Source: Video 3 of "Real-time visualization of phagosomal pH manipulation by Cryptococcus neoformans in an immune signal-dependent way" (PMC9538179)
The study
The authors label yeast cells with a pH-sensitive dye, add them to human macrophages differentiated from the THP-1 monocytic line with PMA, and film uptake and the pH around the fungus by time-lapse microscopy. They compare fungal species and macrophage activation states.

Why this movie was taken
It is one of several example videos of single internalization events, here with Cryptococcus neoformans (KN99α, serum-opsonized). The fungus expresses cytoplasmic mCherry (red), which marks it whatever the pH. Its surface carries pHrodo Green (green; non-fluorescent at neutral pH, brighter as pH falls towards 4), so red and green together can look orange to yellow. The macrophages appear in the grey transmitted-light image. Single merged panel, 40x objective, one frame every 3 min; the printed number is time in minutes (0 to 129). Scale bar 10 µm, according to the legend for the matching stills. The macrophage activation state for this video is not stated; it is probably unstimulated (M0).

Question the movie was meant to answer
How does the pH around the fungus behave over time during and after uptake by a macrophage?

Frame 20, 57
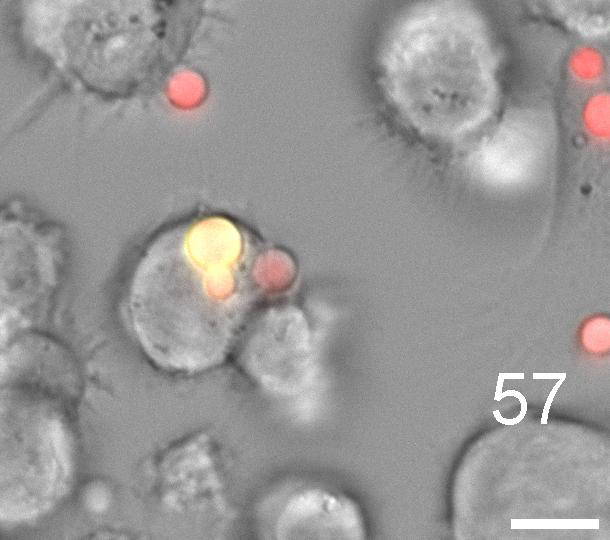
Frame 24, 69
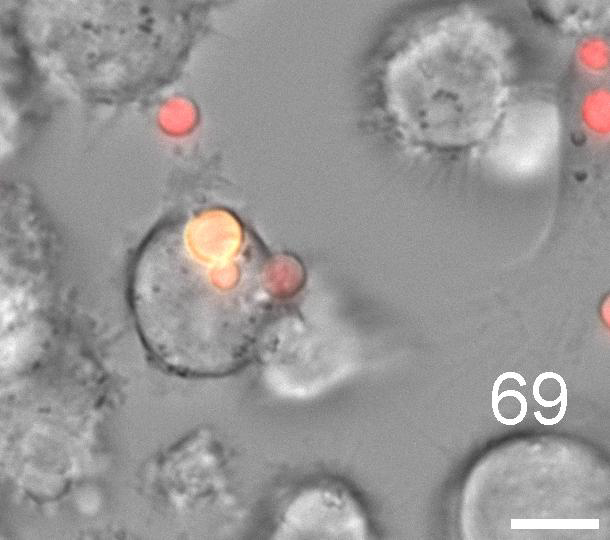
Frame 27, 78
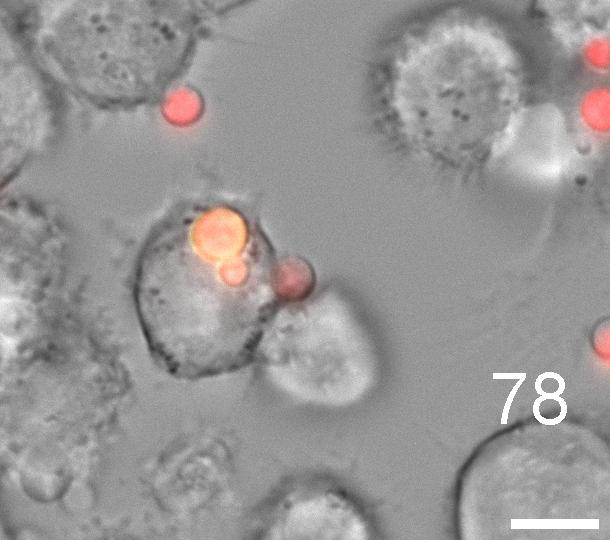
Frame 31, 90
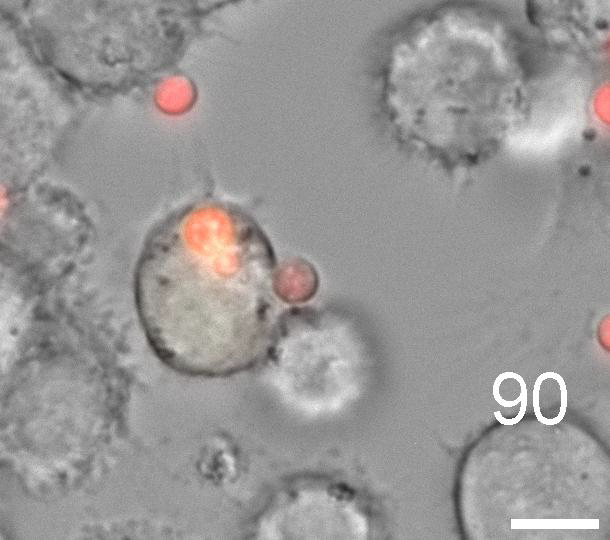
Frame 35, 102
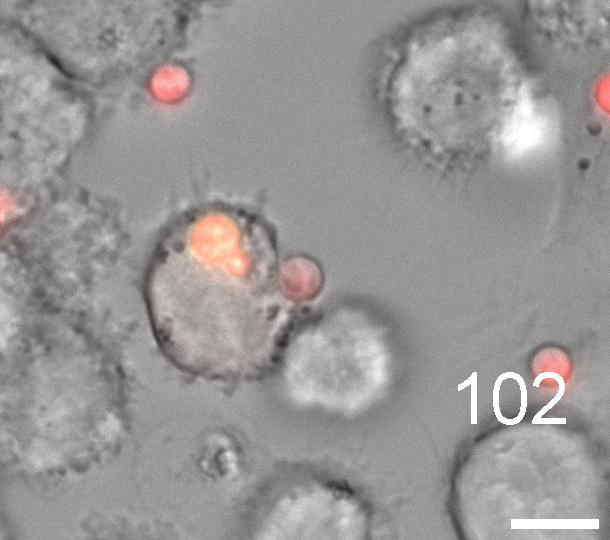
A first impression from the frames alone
One-frame switch: rim breaks up, yeast shrinks and mottles, haze fills the host. Frames: between 84 and 87 min the smooth pHrodo rim is lost, the yeast becomes mottled and slightly smaller, and a haze in both channels fills only this macrophage, while neighbours stay sharp and clear. Established: Cryptococcus phagosomes can become permeable and damaged hosts can autofluoresce. Inference: the phagosome may tear at the same moment that the yeast itself loses volume and some cytoplasmic mCherry, so host-membrane and fungal damage would be one event. The yeast's shrinkage and mottling are not explained by phagosome leak alone; osmotic or ionic shock on exposure to cytosol, or fungal membrane injury, would explain them. Sudden host injury with autofluorescence is the main alternative.

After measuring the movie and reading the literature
Sudden glow fills one fungus-carrying macrophage
In one macrophage, between 84 and 87 minutes, a faint red and green glow filled the cell just as the swallowed Cryptococcus yeast inside lost its smooth outline; whether the yeast leaked into a damaged host or the host itself began to glow cannot be told from this movie.

The tests that would name the cause are missing: raw unclipped channels, a phagosome-membrane reporter, viability dyes, and the same event with yeast lacking mCherry. What follows is one event in one cell.

A macrophage swallows a budding Cryptococcus. The yeast's acid-sensing coat brightens, peaks at about 36-48 min and slowly dims. Between 84 and 87 min the macrophage fills with a faint red and green haze, and the yeast loses its bright rim and smooth outline.

The haze is real. Across the host, outside the yeast, red rises from 63k to 180k and green from zero to 79k. Cell-free background and sampled other cells stay near zero, and grey level is steady. Red is already faintly present at 84 min, before green. Green then decays with a time constant near 12 min. Red falls more slowly and is still there at 129 min.

The yeast changes are present but milder than described. The green rim-to-centre ratio falls from 1.30 to 0.94 and brightfield texture jumps from 5.4 to 9.3. Shrinkage is about 4% in radius at the step and continues gradually. A neighbouring yeast gains texture in the same frame, so focus may contribute, and the adjoining cell gains a trace of red.

This is not the neutralisation the movie illustrates: yeast green had already fallen about 40% between 57 and 84 min and lost only 7% at the switch. Nor is it a spread of surface dye, since the host gained about nine times more green than the yeast lost. Host injury with its own fluorescence (about 35%) and fungal mCherry escaping through a leaky phagosome (about 30%) remain close. Red is clipped over the yeast, so mCherry loss cannot be measured. The host keeps its outline, so overt lysis was not seen. A phagosome tear is inferred only.

None of five other movies shows two-colour filling, including neither of two expulsions. One host in Video 1 gains green only.

The paper uses the movie for acidification then neutralisation and proposes permeabilisation, with intact yeast in its model. Its stills skip the switch; the 126-min still shows the tinted host without comment. Other figures count behaviours. Sudden leak of Cryptococcus phagosomes is published (PMC2920849). What is left as new is the coincidence of yeast change and host filling, once, with its cause open.

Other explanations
(a) Yeast damage with phagosome leak and fungal mCherry entering the host (about 30%). For: same-frame change in yeast and host; red starts slightly earlier and outlasts green. Against: mCherry loss cannot be measured; no membrane was imaged; it leaves the green haze unexplained, because yeast surface dye lost is too little and pHrodo should be dim in neutral cytosol; red in the far patch keeps falling.
(b) Labelled fragments or lysosomal contents released into a transiently acidic cytosol, plus a separate red source (about 15%). For: green fades with tau about 12 min. Against: green mass balance unless the dye brightened.
(c) Focus, exposure or display artefact (about 5% for the haze; perhaps 30% for part of the mottling and shrinkage). For: clipped 8-bit merge; neighbour yeast texture rises in the same frame. Against: background and sampled other cells stay near zero and haze lasts 40 min.
(d) The switch is the moment of phagosome neutralisation (under 5%): green was already falling 30 min earlier and lost only 7% at the step.
(e) Other or mixed (remainder).

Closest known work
PMC2920849 (opened by keyword) is nearest: sudden loss of dextran from Cryptococcus phagosomes in live macrophages, showing permeabilisation, followed by an actin flash. Same: an abrupt leak of the phagosome is known. Left as new: only the coincidence, in one cell, of a yeast appearance change with two-colour filling of the host; the cause is unknown.
PMC9538179 (source, opened): behaviour 2 and galectin-3 damage; switch not reported.
PMC6021110 (opened by keyword): phagolysosomal permeabilisation by LysoTracker loss in populations, with macrophage death; no single-cell switch in the passages read.
PMC11050866 (opened by keyword): LysoTracker loss at 2 h, population-level.
PMC6199499 (abstract only): Candida hyphae disrupt phagosomes and neutralise them.
PMC6815039 (abstract only): THP-1 lysis with corynebacteria. That search found no paper on sudden macrophage autofluorescence.

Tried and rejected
Exposure or background step: rejected. Haze as blur from the bright yeast: rejected, the far patch jumps while yeast brightness does not rise comparably. Red as pHrodo bleed-through alone: rejected, red persists after green is gone. Switch as neutralisation: rejected. Fungal mCherry loss: not measurable, red clipped. Host arrest by texture correlation: no change, weak test. Haze at the two Video 8 expulsions: not found. Segmentation in some frames picked fragments, so radial profiles were used. Neighbour yeast dark-ring radius was unstable and not used.

